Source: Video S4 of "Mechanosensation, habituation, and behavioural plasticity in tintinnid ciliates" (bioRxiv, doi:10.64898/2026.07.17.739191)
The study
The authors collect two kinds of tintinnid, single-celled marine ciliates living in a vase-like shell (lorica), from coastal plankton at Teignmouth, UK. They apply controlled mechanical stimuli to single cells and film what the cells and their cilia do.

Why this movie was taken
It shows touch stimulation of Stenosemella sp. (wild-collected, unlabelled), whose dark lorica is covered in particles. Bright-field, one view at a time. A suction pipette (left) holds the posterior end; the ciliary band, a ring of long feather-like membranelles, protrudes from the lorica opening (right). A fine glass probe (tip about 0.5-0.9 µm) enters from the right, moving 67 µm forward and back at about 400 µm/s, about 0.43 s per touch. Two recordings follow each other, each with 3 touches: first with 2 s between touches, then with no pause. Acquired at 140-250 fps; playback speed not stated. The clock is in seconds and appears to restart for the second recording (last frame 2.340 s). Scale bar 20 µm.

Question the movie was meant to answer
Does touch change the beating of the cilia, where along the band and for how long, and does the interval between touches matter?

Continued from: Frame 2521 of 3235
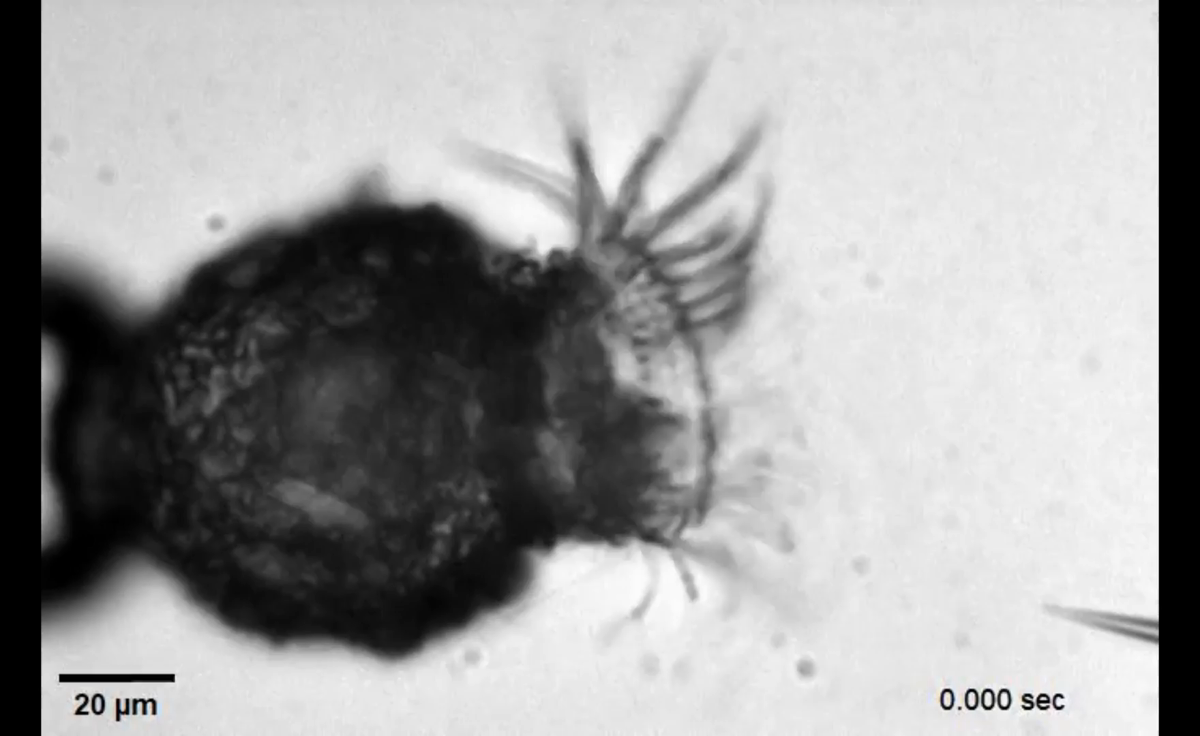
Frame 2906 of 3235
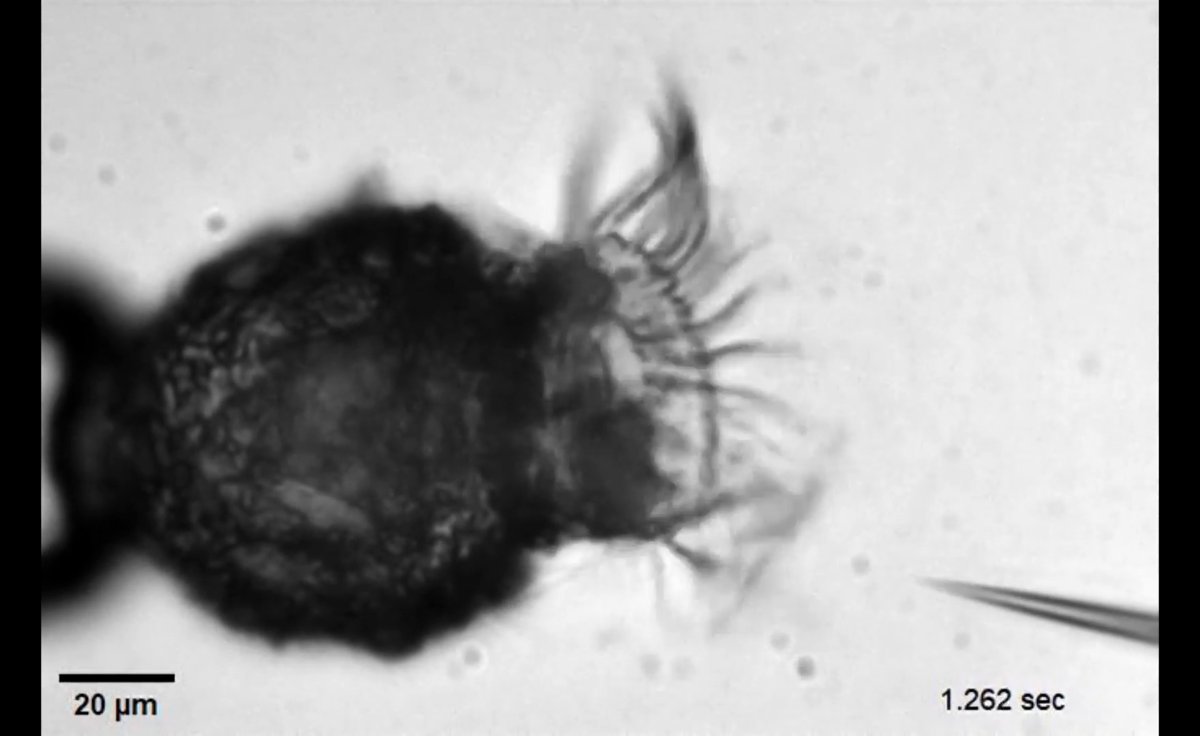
The cell reverses its ciliary beat at each of the first two back-to-back touches and returns to a normal stroke between them. Before contact the blades form graded series at about 38 beats per second, with straight forward bunching at 0.413 s as an ordinary stroke phase. At 0.591 s they are still fanned; at 0.610 s, with the tip some 26 µm short of the rim and just meeting the outer blades, the far flank is already curled into forward hooks. The crossed shapes at 0.628 s and uneven curls at 0.844 s belong to this reversed beat, which runs at roughly 50 per second. It is not an arrest, since poses repeat after 19 ms but not after 24 ms.

Blades fan again from about 0.87 to 1.04 s, still somewhat fast at about 43 per second. The second approach triggers a new reversal by 1.065 s, so the cell detects the touches separately. Its hooks give way to fanning by about 1.2 s, while the probe is still at the band: roughly 0.1-0.15 s of reversal against 0.25 s for the first. Response duration thus shrinks, perhaps because channels inactivate or the membrane is still refractory.

The spread to the far flank within one sampled step suggests a cell-wide signal, probably depolarisation with calcium entry. The oral rim dips about 1 µm toward the lorica at the first touch and 1-2 µm at the second, re-extending between them.

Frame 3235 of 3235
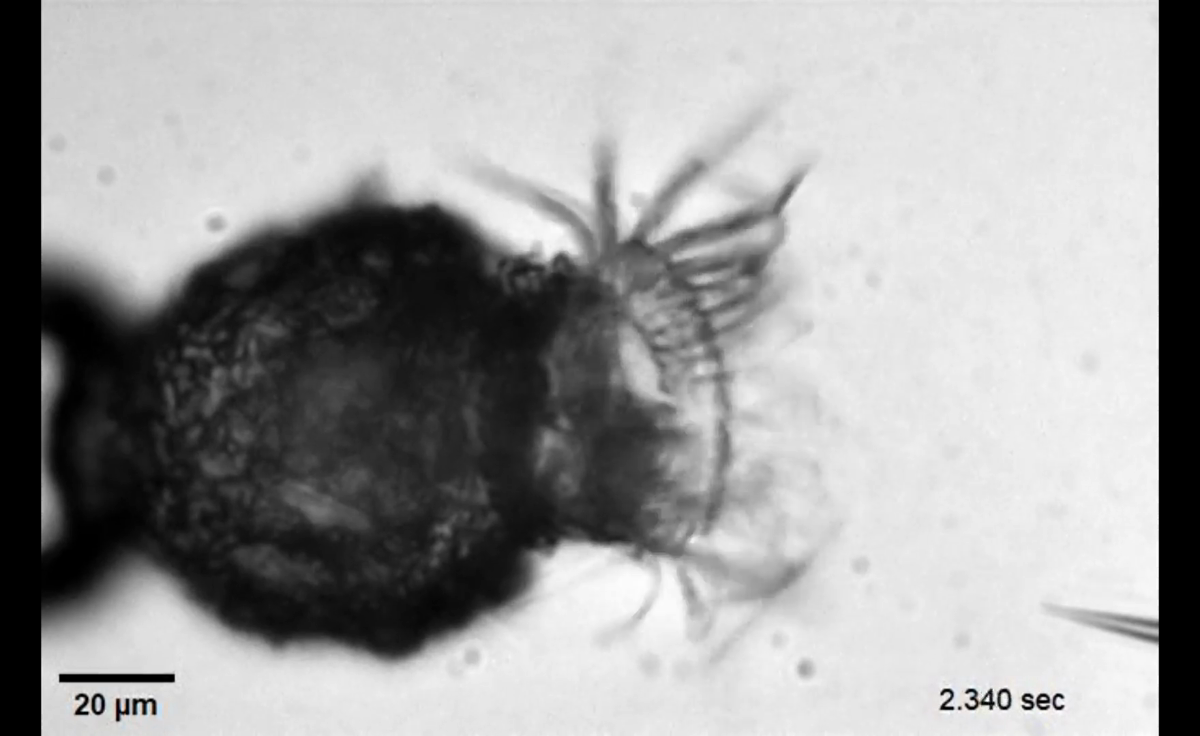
The cell, having returned to ordinary fanned beating at about 41 per second after the second touch, reverses a third time when the probe comes back. Hooked and looped blades appear on the far flank by 1.459 s and dominate until about 1.58 s, with a beat again near 50 per second. By 1.613 s, as the tip draws away, the clumped blades are already passing back to the ordinary stroke. The reversal lasts roughly 0.1-0.15 s, like the second and about half as long as the first. The response therefore neither fuses nor builds up; it is triggered each time but shortened, as expected if channels or the membrane had not fully recovered.

Evenly graded blades are back by about 1.7 s, before the probe is fully at rest. The beat is still fast, about 42 per second, and slows to its starting rate of about 38 by 2.0 s, so normal direction returns before normal rate. If calcium drives both, the reversed stroke may need more of it than the faster beat does. Regular fanning continues to 2.340 s.

The oral rim dips by less than 1 µm at this touch, less than at the earlier two, then extends until it sits about 1.5-3 µm farther out than at the start. No full retraction occurs. One cell with three touches cannot show how general the shortening is.

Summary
Stenosemella feeds and swims with a ring of membranelles, compound ciliary blades that beat with graded phase around the oral rim. In the first recording the band beats steadily at about 34 per second, blades fanning and curving back toward the lorica. Each touch (about 0.61, 3.04 and 5.48 s) switches the whole visible band, including the flank away from the probe, to a reversed beat within about 0.02 s: blades hook forward and the rate rises to roughly 45-50 per second. The change starts as the probe meets the outer blades, before it reaches the rim. Reversed shapes last about 0.3 s, and the rate is near baseline about 0.5-0.6 s after contact. The oral rim steps 1.5-3.5 µm toward the lorica each time and creeps out again over about 2 s.

In the second recording, beating starts near 38 per second. Three touches without pause give three separate reversals, from 0.610, 1.065 and 1.459 s, with ordinary but faster fanning between them. A mechanically triggered depolarisation with calcium entry to the cilia, as in Paramecium (PMC9946239, PMC4588038), could explain this, but the movie shows neither voltage nor calcium.

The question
Yes: touch changes the beat. It reverses the waveform and speeds the cilia along the whole visible band, far from the probe as well as near it. The same shapes and a similar rise in rate occur in a spontaneous reversal filmed without a probe, so this is an active response, not blades bent by flow. Normal shape returns before normal rate.

The interval seems to matter. With 2 s of rest, the three reversals are alike. With no pause, the cell still resolves each touch, but reversed shapes last about 0.25 s at the first and only 0.1-0.15 s at the second and third, and the rim moves least at the third. There is one run of three touches per schedule, and the two loricae look different, so these are probably different cells touched in different places. Flow direction is not visualised, and the 34 per second rate rests partly on the known rate of this species, because sampling alone would also allow 17.

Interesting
First, the cell withdraws slightly at every touch without retracting into its lorica. The far flank moves more than the touched one, so simple pushing by the probe is unlikely. A weak contraction or the backward thrust of reversed cilia could do it. Confidence is high in the movement, low in its cause; blocking ciliary motion while touching, or imaging the attachment in a transparent lorica, would separate them.

Second, direction and rate recover at different times: blades fan backward again while still beating several per second too fast, and the rate then declines smoothly. The two may have different calcium thresholds, or a slower messenger may set the rate. Confidence is moderate; calcium imaging with full-rate kymographs of single membranelles would test it.

Third, reversals shorten when touches follow at once, although the probe is still at the band when the second one ends. This suggests adaptation or a refractory period rather than a response that lasts as long as contact. Confidence is low to moderate from one cell; a series of graded intervals, and sustained contact, would show how quickly the response recovers.

